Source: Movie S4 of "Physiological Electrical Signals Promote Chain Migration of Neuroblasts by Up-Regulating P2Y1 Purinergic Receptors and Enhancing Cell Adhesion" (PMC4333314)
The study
The authors measure natural electrical fields in mouse brain slices and apply weak direct-current fields to cultured mouse neurospheres and to SH-SY5Y cells, a human neuroblastoma line resembling immature sympathetic neuroblasts, to test how such fields affect cell migration and cell-cell contact.

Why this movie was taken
It belongs to the SH-SY5Y experiments, used alongside the neurosphere work. The text cites Movies S3 and S4 together; the label in these frames shows this one is with the field on, and the other is probably the no-field control. Live, unlabelled cells are seen by transmitted light (greyscale, apparently phase contrast) in a shallow electrotaxis chamber at 37 °C. A printed arrow marks a 50 mV/mm field, with + (anode) at left and − (cathode) at right. Single panel, 12 frames. The methods give one image every 10 min, but the interval and total length of this clip are not stated, and no clock or scale bar is visible.

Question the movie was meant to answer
How do the shape, position and mutual contacts of SH-SY5Y cells change, if at all, over time in an applied field?

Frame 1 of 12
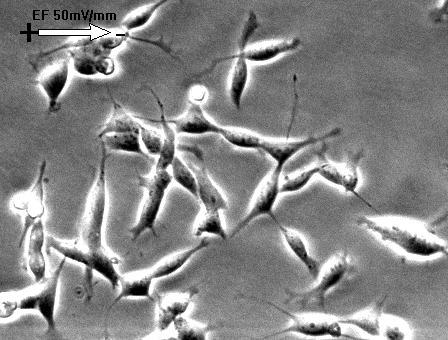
SH-SY5Y cells are neuroblastoma cells that behave much like immature sympathetic neuroblasts. They adhere to the substrate, extend actin- and microtubule-based processes, and move by protruding at one end and pulling the soma along, while adhesion molecules, probably including cadherins and NCAM, hold neighbours together. In other cells, a direct-current field is thought to act mainly at the plasma membrane, redistributing charged receptors or altering local ion entry, which biases signalling and the cytoskeleton toward one pole. At 50 mV/mm, a modest strength for cultured cells, the question is whether that bias turns or moves these cells toward the cathode or anode, and whether it makes them keep or break their contacts.

At the start, most cells are spread and spindle-shaped or multipolar, with tapered processes, some ending in small growth-cone-like tips. Many are joined: a chain of somata in the centre links end to end through short processes and branches to further cells, while others overlap in clusters. Their long axes point in many directions, so no common alignment with the field is evident. A few round, bright cells are weakly attached, perhaps dividing or dying; one frame cannot tell which. This network is the baseline for judging later changes in direction and contact.

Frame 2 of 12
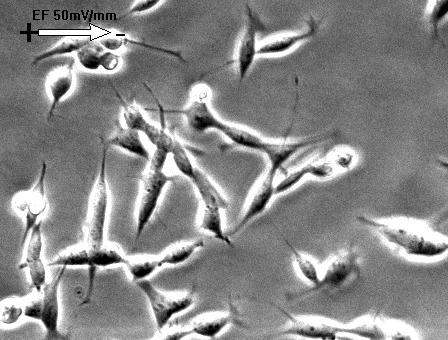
The SH-SY5Y cells are remodelling their processes and adhesions while largely keeping their network, and the soma movements share no clear direction yet. In the upper pair, one cell pulls in its lower tip and shifts upward as its partner extends a forked tip toward the cathode; the two stay in contact. This fits local protrusion coupled to actomyosin retraction, but one cathodal tip is not evidence of field guidance.

Contacts are being exchanged. The small cell below the central chain has shortened and drawn up against its lower neighbour, leaving a thin process toward the chain, so that link has thinned or broken. The spread cell at the cathodal end of the chain has lost its fan-like edge and rounded up, through retraction or perhaps entry into mitosis. In the lower cluster, by contrast, a compact, bright cell has flattened and now reaches the cells above it, so rounding can be reversible here. The crossing cell nearby has straightened along the field axis, but most others have not.

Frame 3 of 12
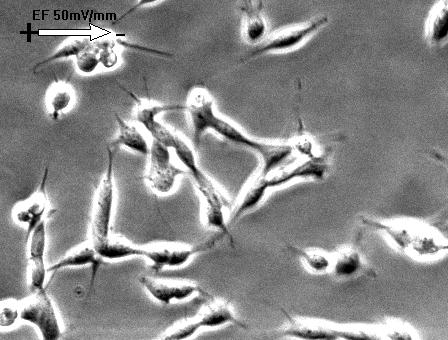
The SH-SY5Y cells are still exchanging contacts, and retraction is the most obvious activity this interval. The central cell that ended in a long tapered tip has pulled that tip back into a blunt, rounded end while its upper part stays joined to the chain, as expected if its distal adhesions released and actomyosin drew the tail in. An isolated cell toward the anode has also rounded, losing most of its tail.

Below the chain, two somata have drawn together, and the cathode-side one has sent a broad, thin protrusion to the chain's lower tip. This restores a bridge rather than inventing one: at the start its process already reached, or nearly reached, that tip, and it had shortened by the last frame. Their lower neighbour has detached and elongated roughly along the field axis. In the upper pair, contact has narrowed or been lost.

The spread, ruffled end now at the cathodal end of the network suggests the earlier rounding there was reversible rather than mitotic, though a round cell beside it makes identities uncertain. A few somata have edged cathodally, but others moved across the axis or stayed put, so collective guidance is not yet evident.

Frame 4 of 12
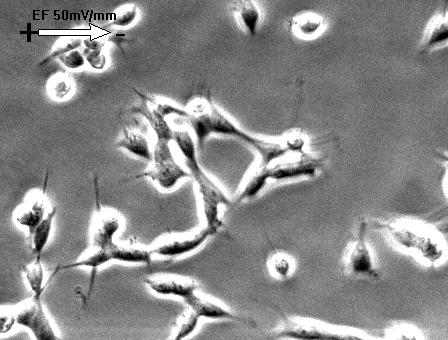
The SH-SY5Y cells keep trading contacts, with actomyosin contraction probably doing much of the reshaping. The tall cell standing on the lower row has drawn its body down toward its neighbours and rounded, leaving a thin fibre where its upper end had been. Its base stays joined, as expected if cell-cell adhesion outlasted attachment to the substrate at its far end. The upper spindle cell has also rounded up and is now clearly separate from its partner; whether it is preparing to divide is unknown.

In the lower row, the cathode-side soma has advanced along its bridge and now abuts the chain's lower tip, so that protrusion was followed by cell-body movement. The elongated cell below has gained contact with the lower pair.

The small pair on the cathodal side has split, one cell moving anodally and the other cathodally. Opposite moves in the same field show that local adhesion and contraction still outweigh any shared directional bias.

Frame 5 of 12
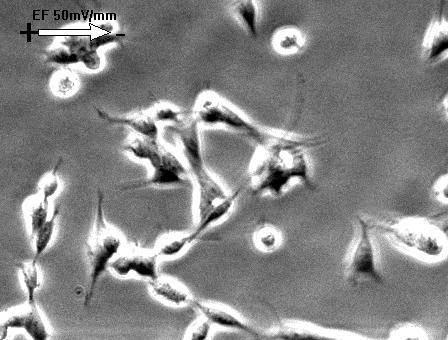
The SH-SY5Y cells appear to be using one another as tracks while contraction compacts parts of the network. Beside the chain's lower tip, a slender cell now lies along its neighbour and points its leading process toward the cathodal group. It is probably the soma that had just bridged to the chain, with another small soma behind it, though close packing makes identities uncertain. Its path is cathodal, but it also follows the neighbour's surface, so contact guidance explains it as well as the field does.

At the cathodal end, two elongated cells have drawn into a compact clump, probably by actomyosin contraction. The rounded tall cell has respread into a spindle across the field axis, so its rounding was reversible. The lower row now touches the cells beneath it, extending the network.

Two isolated round cells shifted anodally; weakly attached cells may simply be displaced. An anodal-side cell has also extended a long process toward the anode, so no shared bias is evident.

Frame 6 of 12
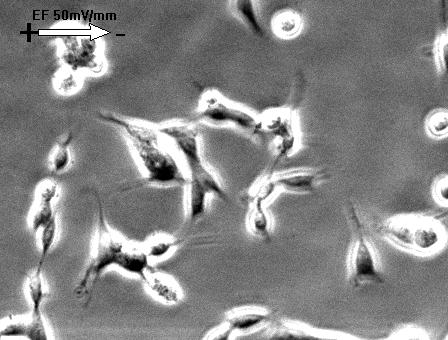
The SH-SY5Y network is breaking into smaller groups, as contacts part at several junctions. The slender cell has left the chain's lower tip, and a small group now sits beneath the cathodal clump, joined to it by a fine strand. That cell probably crossed the gap and joined this group, a clear cathodal step, but the group may include cells shed by the clump, which has also shifted across the field axis.

On the anodal side, a small cell has separated from the top of the column, probably the cell that was bulging there, and carries a thin process that slants cathodally. The isolated round cell has put out a thin neck to the new small group, so it is alive and adhesive rather than simply detached debris.

The chain's tip has split into a fork and drawn back from the lower row. The small soma there stayed behind, with thin processes still pointing cathodally. The row keeps the cell that had just joined it from below, but that cell has parted from the ones beneath, while the upper anodal cluster has rounded up. Actomyosin tension outpulling weak junctions could explain these separations. Whether the field promotes them cannot be told without the control.

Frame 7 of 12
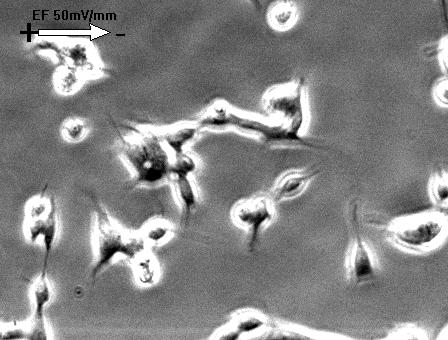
The SH-SY5Y cells are contracting locally while one link in the chain stretches toward the cathode. The upper chain cell has elongated along the field axis, passing beneath the cathodal clump and extending a long, fine process beyond it. This is a clear cathodal extension, but the clump's surface could have guided it, and its anodal end stays joined to the chain.

The strand between the clump and the lower group has gone. That group has drawn into a rounded mass, apparently reeling in the necked cell, while its cathodal member has shortened into a spindle still pointing cathodally. The chain's fork has also collapsed, one branch replaced by a compact soma. In the lower row, the small soma's cathodal processes have faded to faint traces and a neighbour has rounded and shifted anodally, so cathodal protrusions do not reliably lead to movement.

The cell that left the anodal column has rounded and moved by nearly one cell diameter, mostly across the field axis and partly cathodally. The upper anodal cluster has respread with processes toward both poles, showing that its rounding was reversible and that no single polarity is imposed.

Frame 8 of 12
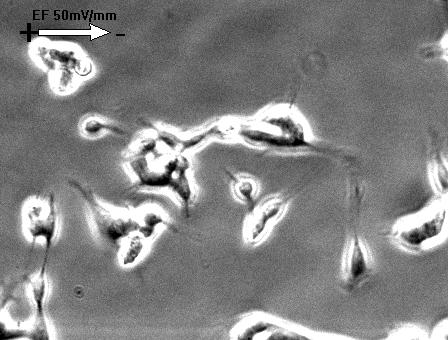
The SH-SY5Y network is compacting around the chain while fine processes make new contacts. The large spread cell has drawn in with the chain's lower cells into a tight, rounded cluster, as expected if actomyosin contraction pulls joined cells together. At the chain's cathodal end, the clump has settled against the cell beneath it, and that cell's process has lengthened cathodally until its tip meets, or nearly meets, the upward process of the lone spindle cell. A neighbour's process may therefore be the target as much as the field is.

The round cell that came from the anodal column has moved about two-thirds of a cell diameter, now almost straight cathodally, and put out a slim process toward the cluster. It is alive and adhesive, and its heading fits either the field or a pull toward neighbours.

Against a shared bias, the small group below has separated into a round cell with two processes and an elongated cell whose body lies anodal to the earlier spindle, though identities are uncertain. The lower row has also drawn anodally, and the upper anodal cluster has rounded again and shifted anodally. Two round cells have disappeared; a blurred, out-of-focus ring suggests that one has floated off the substrate.

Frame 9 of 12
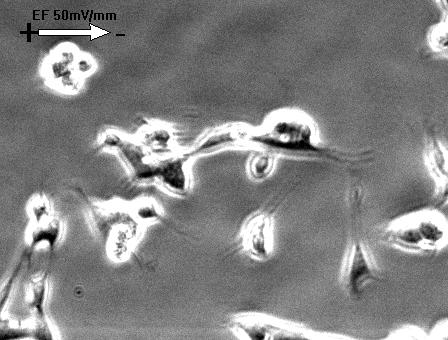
The SH-SY5Y cells are regaining contacts around the chain by reeling themselves in along thin processes. The isolated anodal cell has followed its slim process to the central cluster and joined it, a cathodal step aimed at a neighbour. The round two-process cell has left its partner, moved mostly across the field axis toward the chain and settled against, or very near, the cell beneath the clump, losing its processes. Its former partner has shortened, leaving fine fibres at both ends.

The central cluster has partly reopened: one cell has flattened into a dark, angular shape while another stays rounded with fine fibres on its cathodal side, so that compaction was reversible.

The chain's long process no longer bends toward the lone spindle cell; it runs straight cathodally, past that cell's upward process, and ends in a frayed tip. Continued cathodal growth is compatible with field guidance. A faint trace still lies just beneath it, above the spindle cell's process, so a fine contact may persist and the neighbour cannot be dismissed as a target. This is also only one process.

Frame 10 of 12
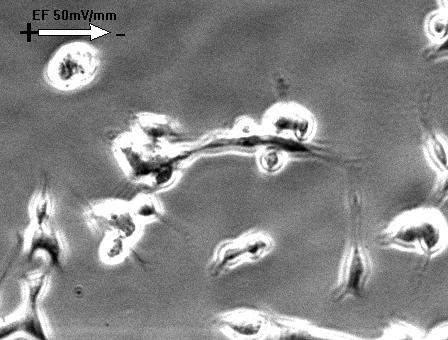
The SH-SY5Y cells are pulling the central cluster tight again, probably through actomyosin tension carried across their junctions. The newly joined anodal cell has drawn in its protruding end, and the flattened, angular cell has shrunk to a rounded lobe. The cluster now nearly touches the lower row, while its connection to the chain survives. The anodal cluster has also smoothed from several lobes into a ball, with only a small cathodal shift, so compaction can tighten contacts with little travel.

The chain's long process still runs cathodally, but it has thinned and made no further advance, with a faint trace still lying between it and the lone spindle cell's upward process. A stalled tip beside a neighbour fits guidance by the field or by that neighbour, so the choice between them remains open.

The small round cell under the chain has edged cathodally along it, whereas the isolated cell below has elongated obliquely and moved its body anodally. The anodal-side column has lost one of its connecting struts. Contact gain and loss therefore continue together, without one shared direction.

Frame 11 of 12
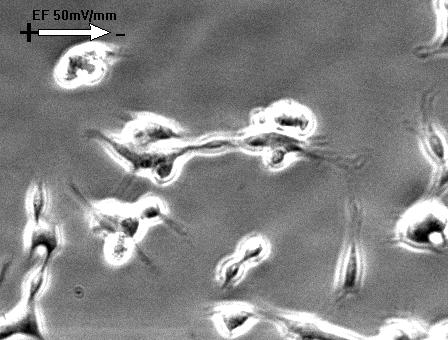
The SH-SY5Y cells are relaxing the last round of compaction and sending processes out toward both poles. In the central cluster, the lower cell has respread into a long taper pointing anodally, while the cell above it has smoothed into a separate dome, still in contact. The gap to the lower row has reopened, so the earlier tightening was again reversible, probably because contraction eased and new substrate adhesions formed.

The anodal cluster has extended a ruffled cathodal protrusion and shifted about a third of a cell diameter that way, and the small round cells on the chain have edged cathodally against its clump and soma. The lower row, however, has lengthened fine processes toward both poles.

The chain's cathodal process has barely advanced and ends in a hooked tip, while the thicker part of the lone spindle cell's process has drawn back slightly. Only faint traces lie between them, so no firm junction is evident. The isolated cell has narrowed at its waist into two lobes; cytokinesis is possible, but two adhering cells or uneven contraction would look the same.

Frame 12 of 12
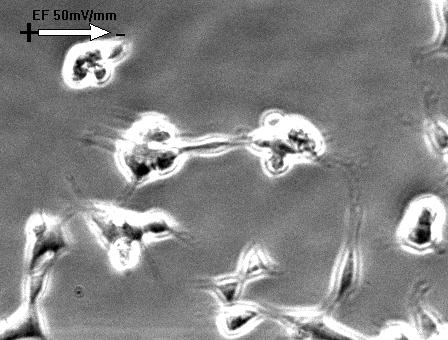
The SH-SY5Y cells are gathering into compact groups while their processes form new bridges. The central cluster has pulled in its long anodal taper and rounded up, leaving fine retraction fibres, and the clump has tightened around the cell beneath it. Their connecting process persists, so junctions hold while actomyosin contraction probably draws the somata together.

The isolated two-lobed cell has spread into two angular bodies joined by a thin strand, the lower one now at or against the bottom group. Daughters respreading after cytokinesis would fit, but so would two adhering cells separating. The lone spindle cell has extended its lower end to the bottom group, while a faint, nearly continuous thread now spans the gap from its upper process to the chain's fading cathodal tip, perhaps a thin contact.

The anodal cluster has again advanced about a third of a cell diameter cathodally, behind its earlier protrusion. It has now moved about one cell diameter since frame 8, the steadiest cathodal movement seen here. Even so, this clip shows mainly reversible shape change and contact exchange, with mixed directions; a weak cathodal bias would need tracking against the no-field control.

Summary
SH-SY5Y cells move by coupling protrusion and adhesion to contraction, probably actomyosin-driven, while junctions transmit tension between neighbours. At frame 1 they form a loose network of spread, tapered cells with mixed orientations. In frames 2–5 they exchange contacts, retract tips, round and respread; one soma follows a restored bridge to the chain. In frames 6–7 several junctions part, leaving smaller groups, while a chain cell extends a long process cathodally. A small cell also leaves the anodal column (frame 6), moves across the field axis and then cathodally, and joins the central cluster (frame 9). From frame 8 the central cells compact, partly reopen (frames 9 and 11) and tighten again (frames 10 and 12), so the compaction is reversible. By frame 12 two compact groups remain joined by a straight bridge, while cells near the bottom have spread and formed new links. The anodal cluster moves about one cell diameter cathodally between frames 8 and 12, after an anodal shift. Times can be given only by frame: at 10 min per frame the clip would span about 110 min, but that interval is unconfirmed.

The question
The movie answers this partly. Shape changes clearly: spread spindles (frame 1) become more compact, rounded groups (frames 8, 10, 12), and the area covered by cells falls by roughly a quarter to a third, mostly by frame 8, though some of this is cells leaving the field of view. Contacts are dynamic: many break (frames 6–7), yet the central chain connection survives and compact groups gain close contact (frames 8–12). Position changes are small and mixed. The anodal cluster and the column-derived cell moved cathodally, while the lower row (frames 7–8) and the isolated cell below the chain (frames 9–10) moved anodally. The long cathodal process (frames 7–12) is suggestive, but it is one process and stays close to a neighbour's. Collective cathodal migration is therefore not evident. In the companion no-field clip (Movie S3), cells also exchange contacts and sometimes round, so contact exchange needs no field; but they stay flat and branched over 24 frames, without a sustained fall in covered area. That fits field-promoted compaction, but one clip each, with different fields of view and contrast, cannot establish it.

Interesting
First, the network condenses into balls joined by a straight bridge, resembling tension-driven "dewetting", where cell-cell cohesion outweighs substrate adhesion. The shape change is clear and absent from the no-field clip; the mechanism is a guess, and chamber stress or phototoxicity could contribute. Blebbistatin, cadherin or NCAM blockade, laser cutting of the bridge and replicate controls in the same chamber would test it.

Second, the lone spindle cell on the cathodal side holds its long process across the field axis from about frame 4 to 12, with repeated shortening and regrowth. Some other cell types align perpendicular to fields, but this is one cell, and a neighbour's tip or an old adhesive track could hold it there; faint traces linking it to the chain's tip (frames 9–12) favour the neighbour. Rotating the field and measuring many isolated cells would separate these.

Third, the isolated cell below the chain narrows into two lobes (frame 11), then appears as two bodies joined by a strand (frame 12). Cytokinesis is possible, as are two adhering cells separating; confidence is low. Faster imaging with a nuclear label and a midbody marker would decide.

